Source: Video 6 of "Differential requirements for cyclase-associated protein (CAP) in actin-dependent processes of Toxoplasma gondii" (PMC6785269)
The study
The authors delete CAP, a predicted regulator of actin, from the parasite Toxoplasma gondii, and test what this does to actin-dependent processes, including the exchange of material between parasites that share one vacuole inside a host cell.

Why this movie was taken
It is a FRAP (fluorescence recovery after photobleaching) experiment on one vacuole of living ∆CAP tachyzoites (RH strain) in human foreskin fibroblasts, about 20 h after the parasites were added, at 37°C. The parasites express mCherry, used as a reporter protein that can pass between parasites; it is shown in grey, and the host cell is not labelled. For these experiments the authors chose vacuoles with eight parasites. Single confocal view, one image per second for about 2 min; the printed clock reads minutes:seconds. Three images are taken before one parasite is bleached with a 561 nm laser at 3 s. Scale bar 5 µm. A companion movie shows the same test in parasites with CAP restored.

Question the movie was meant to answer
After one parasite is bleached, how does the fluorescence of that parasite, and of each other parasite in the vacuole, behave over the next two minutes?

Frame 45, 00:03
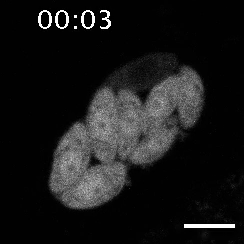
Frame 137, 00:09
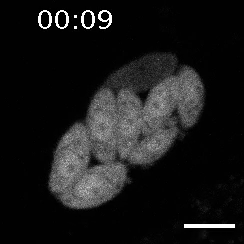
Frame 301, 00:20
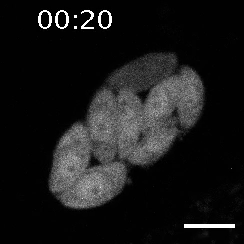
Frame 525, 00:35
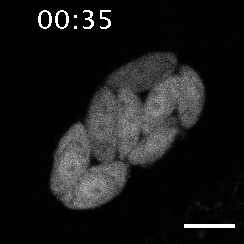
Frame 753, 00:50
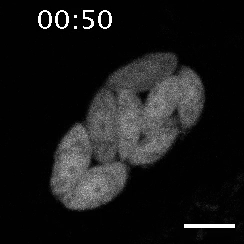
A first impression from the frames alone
Without CAP, mCherry exchange is nearly all within one pair, not lost altogether. Frames: after the bleach one sibling falls to about 68% while the bleached parasite rises to about 66%, and the six others keep 93–100%. The outcome is therefore neither a sealed cell nor a shared vacuole: two cells converge on an intermediate level that none of the rest join. Inference: actin turnover supported by CAP may be needed to keep older links open, while a link from the latest division forms or persists without it. Division timing could then be coordinated in twos rather than across the whole vacuole. One vacuole only, and lineage was not followed.

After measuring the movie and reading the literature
Parasites lacking CAP share protein in pairs
In the one filmed vacuole lacking the actin regulator CAP, a bleached parasite refills almost wholly from one touching neighbour while the other six barely change, which the source paper already reports and plots.

What cannot be tested comes first: lineage was not followed, so whether the linked parasites are sisters is inference, as is any cause linking CAP to old and new connections.

The observation itself is real, in one bleached parasite in the one ∆CAP movie. That parasite is bleached to 18% and climbs to 66% in two minutes, while one of seven unbleached parasites falls from 100% to 68%; the other six stay at 94-102%. Nine changes of measuring region give the same pair of values within about 0.02, with no clipped pixels. The partner is untouched just after the bleach and then fades over its whole area, with sharp borders. In both control movies the bleached cell returns to about 90% and all sampled neighbours lose a similar, small amount.

One measurement goes against a sealed pair. Two equal closed cells would level near 59%, not 69%. A closed pair needs a partner 1.5 times larger, but its visible area is only 1.07 times larger, and a small inflow fits better. Cell depth and reversible darkening of mCherry leave this open.

The source paper already reports the finding. It cites this movie for recovery predominantly from one other parasite, plots this vacuole in Figure 5Bii, and concludes from bleaching parasites in turn that only close pairs communicate rapidly. In its figures, 8 of 8 such bleaches have one dominant donor, giving four separate pairs in 2 of 2 vacuoles, though weaker second declines appear in some runs. More widely, pairing is only the commonest outcome: by eye, about half of ∆CAP vacuoles have one donor, a quarter none and a quarter several, and only about half the heat-map rows have one strong donor.

The interpretation is therefore partly supported. Sisterhood is plausible, but closeness at the basal ends explains the choice of partner equally well. Electron microscopy of one ∆CAP vacuole shows the other links still present as tubes, so older links are not lost as structures, though they may pass protein poorly. Division timing in twos is not supported at the stage filmed: 98.3% of ∆CAP vacuoles divide in step at 20 h.

Nor is the sister idea new. A 2018 study of ∆ash4 parasites found single-partner recovery in over half of vacuoles and proposed independent sister pairs; early-cyst parasites were earlier seen connected two by two. Only a lineage test in ∆CAP vacuoles remains.

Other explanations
1. Bleach spill. Against: partner at 0.998 just after the bleach, then decays as the other recovers. Under 0.02.
2. Drift, focus, clipping or ROI choice. Against: drift about 1.6 px, no clipping, stable over nine ROI variants. Under 0.02.
3. The partner is just the nearest basal end, whatever its ancestry. For: the paper says transfer is always between cells close at their basal ends. Against: disjoint pairs in 2 of 2 mapped vacuoles suit sisters, but authors chose which cells to bleach, and proximity is confounded with sisterhood. About 0.4.
4. The pair is slowly fed by others. For: rising sum, better fit with inflow, visible area ratio only 1.07. Against: no second donor stands out among six; the lowest relative to its peers is 3.5% down. About 0.5 as a minor addition.
5. Division coordinated in twos. Against: 98.3% synchronous in ∆CAP at 20 h against 99.6% in controls, then 93.4% at 24 h and 87.8% at 30 h. Whether late asynchronous cells come in pairs is untested. Under 0.1 at the stage filmed.

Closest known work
Nearest: PMC6785269 (source, opened): same vacuole, same result, with counts. What is left is only the sister inference. 
PMC6147133 (∆ash4, 2018, opened): recovery from a single parasite in over 50% of mutant vacuoles, at least 30 vacuoles per strain; time-lapse pairs; model of functionally independent sister pairs. Same pairing and sister idea; differs in gene and in proposing scission, whereas ∆CAP links persist by EM. 
PMC5477499 (MyoI/MyoJ, 2017, opened): early-cyst bradyzoites connected two by two; long cytochalasin D leaves only a subset connected; knockouts do not recover. 
PMC6372287 (FRM3, opened): partial residual connections in few vacuoles. 
PMC5375643 (act1 knockout, opened): no recovery at all.

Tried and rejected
Bleach spill, drift, clipping, repeated frames and ROI choice. A closed pair of equal volumes was rejected (rms 0.022). A larger partner as the sole cause of the high plateau is not supported by visible area, 1.07 times rather than 1.5. No second donor was found. The site of the link was not resolved: at 6-10 s both ends of the partner had dropped more than its middle.

